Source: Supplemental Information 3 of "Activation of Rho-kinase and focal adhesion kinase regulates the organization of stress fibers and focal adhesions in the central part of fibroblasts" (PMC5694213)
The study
The author uses cultured mouse fibroblasts lacking FAK (FAK-/-, from embryos also null for p53) to ask how FAK and Rho-kinase act on actin stress fibers and focal adhesions. Cells are treated with a Rho-kinase inhibitor, which is then washed out so that Rho-kinase becomes active again.

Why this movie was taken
To follow actin in living FAK-/- cells after Rho-kinase is reactivated. The cells express GFP-actin (shown in grey; brighter means more labelled actin near the substrate). They were kept in 10 µM Y-27632 for 1 h, then washed with fresh medium. Imaging is by total internal reflection fluorescence microscopy, which shows the cell-substrate interface. Single panel, aimed at actin filaments in the central portion of the cell. The printed clock runs from 0 min (end of inhibitor treatment) to 91 min, over 92 frames, about 1 min apart. No scale is given.

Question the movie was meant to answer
What happens over time to actin filaments in the central part of a cell without FAK once the Rho-kinase inhibitor is removed?

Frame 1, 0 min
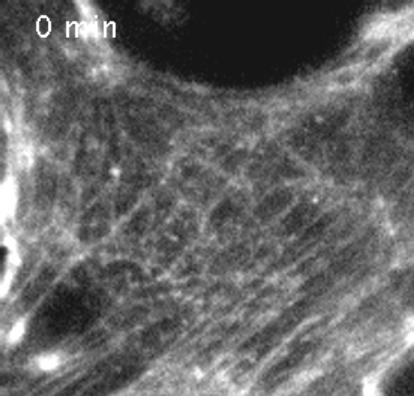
This fibroblast builds its ventral actin into stress fibers, contractile bundles of actin and myosin II normally anchored to the substrate through focal adhesions. Rho-kinase is known from other work to keep myosin active, by phosphorylating its light chain and inhibiting the phosphatase that would reverse this. It also stabilizes filaments through LIM kinase and cofilin. FAK normally promotes adhesion turnover and helps restrain Rho signalling, so this FAK-null cell lets the author ask how actin responds to returning Rho-kinase activity without that regulator.

At the end of an hour in Y-27632, the central actin is in a relaxed, poorly bundled state. GFP-actin there forms a faint, irregular mesh of thin strands and small puncta, with only one slender strand running obliquely toward the cell edge. Some order survives: fine, roughly parallel filaments run along one flank, and denser actin lines the concave free margin and collects in bright patches at the edges. Those peripheral structures probably depend less on Rho-kinase, as reported in other fibroblasts. The dark patch beside the oblique strand is actin-poor near the substrate, or membrane lifted out of the TIRF field. Washout should now let myosin pull on this mesh; whether it can build bundles from it is the question.

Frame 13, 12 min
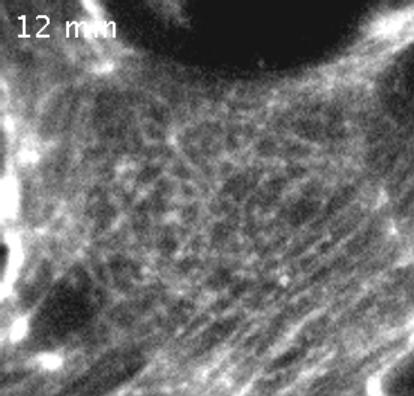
Twelve minutes after washout, the cell is remodelling its central actin but has not built lasting stress fibers there. Thin strands assemble and are lost within minutes: several cross the centre between about 4 and 8 min, then break up, and the oblique strand seen at the start is largely gone by 12 min. One strand running inward from a bright actin node persists. The mesh around it has become coarser, with short clumps and puncta between actin-poor gaps.

Y-27632 is readily reversible, so myosin is probably regaining activity and gathering loosely anchored filaments into foci faster than they can align into bundles. Ordinary filament turnover, or strands lifting out of the TIRF field, could also contribute; myosin and adhesions are not labelled.

The parallel filaments on the flank persist, perhaps because they are better anchored. The concave margin has crept slightly outward while its thin actin rim loses definition. This does not argue against contraction: a free edge slung between adhesions takes a radius set by tension along the edge divided by tension in the cortex [PMC8391736], so flattening can mean that edge tension is rising. Slow protrusion would look the same.

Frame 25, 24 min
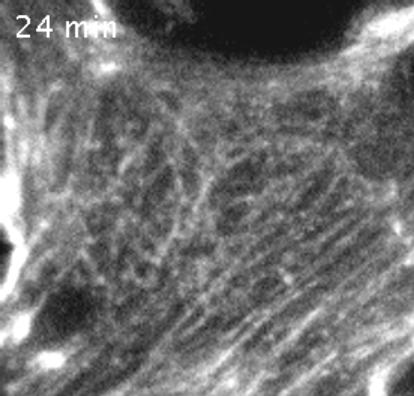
The cell is now drawing its central mesh into longer strands, the first sign of sustained bundling there. Until about 16 min the centre is still puncta and short pieces, and the strand from the actin node loses its continuity. From about 18 to 20 min, curved strands appear beside widening actin-poor gaps, and by 24 min two run close together through the centre, longer and more continuous. Clumping thus looks like a step toward alignment rather than an alternative to it.

Returning myosin activity probably pulls neighbouring filaments together, clearing the gaps. The strands' curvature suggests sideways pull from the attached mesh, unlike a bundle held taut between two firm anchors. New polymerization, or strands settling into the TIRF field, could contribute.

The flank filaments have become straighter and more continuous and now reach farther into the centre, perhaps because existing order and anchorage favour bundling. The concave margin keeps moving outward at its middle while its ends stay put, so the arc is flattening. That fits rising tension along the edge, though slow protrusion would look similar.

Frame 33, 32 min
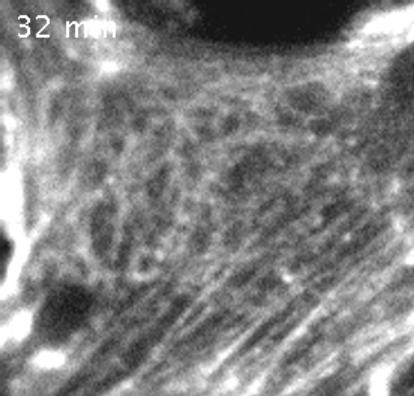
The cell keeps strengthening its flank bundles but fails to hold the strands it had drawn through its centre, so my earlier reading of those as sustained bundling was premature. The paired central strands last to about 25 min, then fragment by 27 to 28 min into puncta and short links. What remains is a net of actin around rounded gaps, including an elongated gap toward the actin-rich side edge, most open at about 30 min and bordered by a thin strand, and a small gap rimmed by a ring of actin. The image loses about a quarter of its sharpness between 24 and 32 min, so the net's thick, rounded look and some of the fragmentation may be defocus.

Myosin pulling on poorly anchored filaments would probably produce the loss of the strands: they form, then break or collapse into nodes because nothing holds their ends. Filament turnover or strands leaving the TIRF field remain alternatives.

On the flank, a short bright segment becomes part of a longer, continuous bundle by 28 to 32 min, and the outer bundles become better aligned despite the softer focus; the finest filaments nearer the centre blur. This supports the idea that existing alignment, and perhaps anchorage, favours lasting bundles. The concave margin still flattens outward.

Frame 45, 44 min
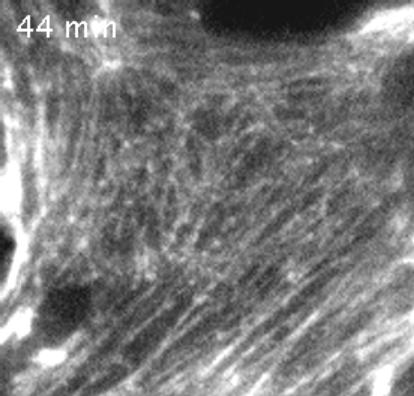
The cell now orders actin from its borders inward, while the centre still cannot hold bundles. The elongated gap near the actin-rich side edge fills in by about 36 min while focus is still soft, and it stays filled when the image sharpens at 37 min, so its closure is not just a focus effect. From 37 min, fine parallel filaments are resolved beside that edge and persist to 44 min, and many thin, aligned flank filaments reach toward the centre. The focus change may have revealed some of these, and the blurring of fine flank filaments I noted at 32 min was probably defocus.

In the centre, short strands converge by 42 min but are broken into dots and fragments by 44 min. Renewed myosin pull may align filaments that the borders anchor, whereas central ones probably lack stable attachments; neither is labelled. The flank gains order more than thickness, and its brightest bundle is now less continuous. The concave margin still advances.

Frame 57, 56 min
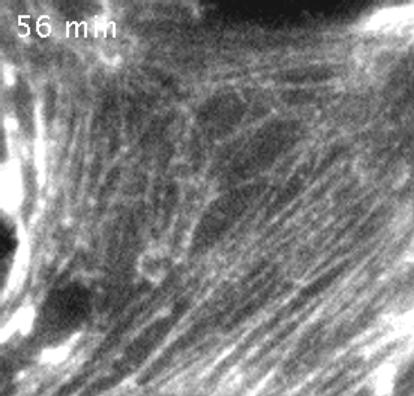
The cell now separates its actin into aligned bundles along the borders and a thinning net in the centre. Central strands last longer than before: a short strand present by 46 min lengthens to about 54 min and still borders a widening gap at 56 min. It bows away from the gap, toward the mesh, as expected if the mesh pulls on it sideways. Two gaps merge less than they enlarge, and the strand between them thins by 56 min. Myosin is probably gathering the net into its struts, although filament loss or membrane lifting from the substrate could also open gaps.

Flank filaments become straighter and more continuous, reaching farther inward, and from about 52 min filaments also align parallel to the concave margin, which still advances as a flattening arc. Tension is probably better supported at these borders. A small actin ring is distinct again near the central strand's lower end from about 50 min, close to where an actin-rimmed gap stood at 28 to 36 min and a bright clump at 39 to 46 min. It may be one lasting site, but its identity is unclear without adhesion or membrane markers.

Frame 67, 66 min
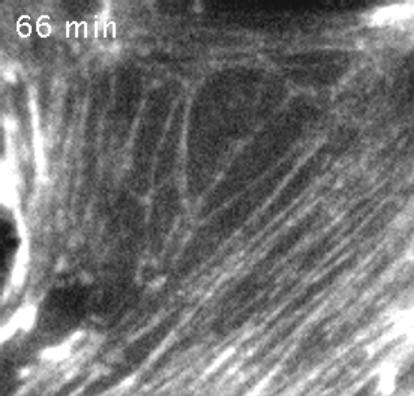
The cell now converts much of its central net into thin, straight strands. The change is abrupt: at 59 min the upper mesh opens into an actin-poor gap while actin crowds just below, and by 61 min several roughly parallel strands span the cleared region. At least three persist to 66 min, with the most prominent becoming longer and more continuous, so the centre can hold strands better than I judged at 44 min.

Myosin probably tore or gathered the weak mesh, leaving the load on filaments that then aligned. The strands end in branched junctions, on actin running along the concave margin and on a central node, suggesting they pull against other actin as well as any adhesions. Brief membrane lifting could also explain the gap at 59 min, and new polymerization the strands.

Selection continues: the oblique strand between the two gaps thins and breaks up, nearly merging them, while the innermost flank bundles become straighter and more continuous. The ring starts to lose its outline by 66 min. The margin still advances.

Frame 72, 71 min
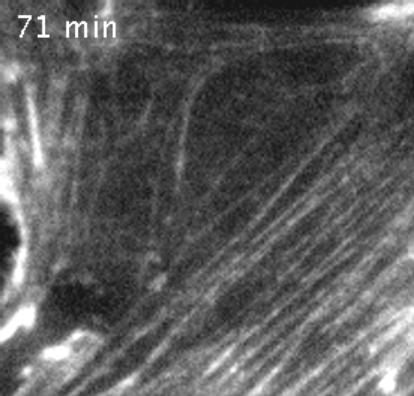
The cell is now dismantling the central strands it formed around 61 min, so they last only about ten minutes, and my 66 min view that the centre can hold them was too generous. The most prominent strand loses continuity with its central node by about 69 min, as the node disperses. By 71 min it ends blindly, and its neighbours are faint or fragmentary. The remaining strand shortens only slightly and keeps its course, without an obvious recoil, so it may carry little tension or still be held along its length. Disassembly, or the end rising out of the TIRF field, would look similar to rupture. The oblique strand between the gaps briefly straightens before fading by 71 min, and the mesh below the concave margin also clears.

The loss is not confined to the centre. After about ten nearly steady minutes, GFP-actin near the substrate falls between 66 and 71 min by about 30% in the centre, 24% on the flank and 17% at the side edge. On the flank, however, the filaments keep their contrast while the haze between them goes, whereas in the centre the strands themselves fade. General dimming or defocus therefore cannot explain all the central loss, and better anchorage or mutual support on the flank remains likely. The ring, which I thought was dissolving, is recognizable again at 68 to 70 min.

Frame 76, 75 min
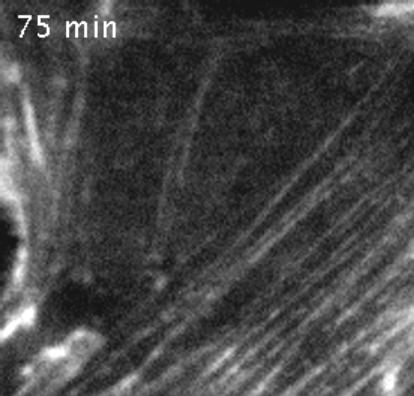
The cell now clears most of its remaining central net, leaving one thin line of actin across it. A short fragment between this line and the side edge bends into a hook by 72 min and is gone by 73 min, as a slack piece might when it loses an attachment. The main strand does not finish disassembling, as I expected at 71 min. By 74 min its upper bend straightens, and a faint neighbouring strand overlaps its free end and runs on to the node and ring.

That side-by-side overlap suggests crosslinking or myosin is restoring a load path, and straightening fits renewed tension. New polymerization or settling into the TIRF field could also contribute. The line is dim, so it is not yet a robust stress fiber.

The innermost flank bundle, by contrast, extends as a straight, continuous cable toward the concave margin by 75 min. GFP-actin near the substrate meanwhile keeps falling everywhere, by another third in the centre and nearly as much on the flank in four minutes. Such a steep fall after an hour without one is unlike steady bleaching. The cell is probably losing actin filaments from its lower surface or lifting that surface from the glass, although a change in illumination is not excluded by these frames.

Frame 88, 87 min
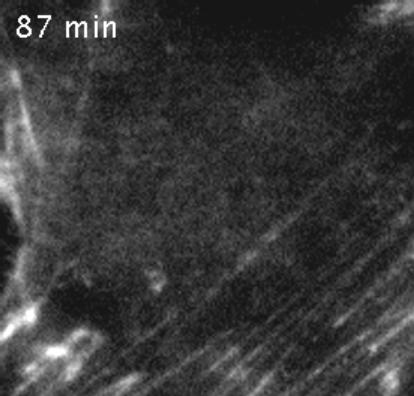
The cell now loses its last central strand, and stress-fiber loss spreads into the inner flank. The thin line fades from its lower part by 79 min and is gone by 81 min, so the restored load path I suggested at 75 min did not last. As it goes, diffuse GFP-actin in the centre rises by about a third, to about 83 min, while the flank continues to dim. Neither bleaching nor simple lifting of the centre would do this; filaments disassembling into a diffuse pool, or the cell body settling closer to the glass, could. The ring shrinks to a compact patch.

A strand near the side edge becomes clearer between 77 and 81 min, then nearly disappears by 87 min. The innermost flank bundle loses its reach toward the concave margin from about 79 min; its neighbour lasts longer, then becomes faint and patchy. I therefore overstated the durability of these bundles. Outer ones remain sharp, but the outer flank has lost almost half its 75 min signal.

The filaments along the concave margin, which had moved outward with it, vanish by about 83 min, and by 87 min the adjacent dark zone has spread back inward as an arc. If those filaments carried the edge tension, losing them would let the edge curve back in; lifting would look the same. Loss of end support could destabilize inner bundles under myosin pull, but depolymerization is equally possible.

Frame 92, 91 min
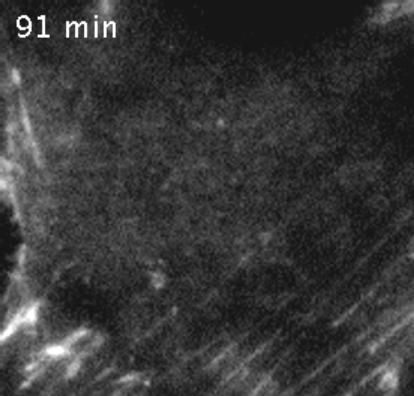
The cell ends the movie without stress fibers in its centre, and it is now dismantling the flank bundle that bordered that region. This bundle, already patchy at 87 min, stays traceable to 89 min. Its inner portion then breaks into separate segments by 90 min and faint remnants by 91 min. Its two brightest patches stay close to their original places as the actin between them fades, with no obvious recoil. That favours filament disassembly or lifting along its length over a snap under high tension; in other cells, cofilin dismantles bundles that are not under tension and spares contractile ones [PMC4714978]. Neighbouring inner filaments also shorten or fade. Outer bundles and side-edge actin remain, but at about a quarter and two fifths of their 66 min signal. The dark arc at the concave margin has moved back to about where the edge stood at the start.

Returning Rho-kinase activity thus probably let myosin gather central actin into strands, but none lasted. In fibroblasts with FAK, adhesion remodelling may let central bundles become anchored; here poor anchorage is a plausible cause of failure. The late loss across the whole field suggests the cell also lost filaments, or contact with the glass, far beyond its centre. Without adhesion or myosin markers, or a FAK-expressing control, this movie cannot separate these causes.

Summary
Stress fibers need myosin II to pull actin filaments together and firm attachments to bear that pull. Rho-kinase sustains myosin activity, while FAK normally promotes adhesion turnover and restrains Rho signalling. At 0 min, after Y-27632, this FAK-null fibroblast has a loose central actin mesh with fine parallel filaments on one flank. After washout, the mesh coarsens by 12 min, then forms strands that break up by 27 to 28 min, partly under softer focus. By 56 min the flank and margin filaments are better aligned while central gaps widen. Straight central strands appear at 61 min but largely fail by 71 min. One thin line remains at 75 min and is gone by 81 min. From about 66 min GFP-actin near the substrate also falls across the whole field, to about a quarter on the outer flank by 91 min. The inner flank bundles disassemble, and the centre ends with only diffuse actin and a small patch. Returning contractility probably gathered the mesh faster than stable anchorage could form, but myosin and adhesions were not labelled.

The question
In this FAK-null cell, central actin filaments change from a mesh into transient strands and are then lost; no lasting central stress fibers form within 91 min. The 0 and 12 min frames show the mesh, 61 to 66 min the best strands, 75 min the last line, and 91 min the empty centre. The movie answers the descriptive question clearly for one cell. Bleaching alone is a poor explanation: the signal is steady for ten minutes before falling, and diffuse central signal rises by about a third from 75 to 83 min as the last strand goes. In the low-power view of this cell, a labelled fragment outside it stays bright while the cell's total signal falls about threefold, although the fragment's core may be near saturation. Thin, dim filaments could still be hidden at the end. Why the strands fail is answered only partly: without a FAK-expressing or untreated control, or adhesion and myosin markers, neither FAK loss nor Rho-kinase can be shown to be the cause.

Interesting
The concave margin flattens outward for over an hour, carrying the filaments beneath it, then its dark arc returns to about the starting position after those filaments vanish by 83 min. An arc's radius reflects edge tension divided by cortical tension [PMC8391736], so the filaments may be a tension cable rather than a protrusion. The sequence is clear, the cause uncertain, and lifting could mimic the return. Cutting them by laser while imaging the membrane would test it.

The late loss of GFP-actin spans the whole field, and the inner flank bundle fades between two nearly stationary patches at 89 to 91 min without obvious recoil. This suggests disassembly, perhaps by cofilin acting on slack bundles [PMC4714978], or the lower surface lifting from the glass. I am moderately confident that it is not snapping, although one-minute intervals could miss recoil. Comparing TIRF with widefield imaging of a membrane marker would separate disassembly from lifting; labelled cofilin and zyxin would test the first.

An actin ring is visible from about 26 to 36 min, a clump near the same place at 39 to 46 min, a ring again from about 50 min, and a patch at 91 min, outlasting the central strands. It could be a podosome-like structure or an anchored node. That the site persists is fairly clear; its identity is a guess. Cortactin, Tks5 and paxillin labelling, with a matrix-degradation assay, would help.

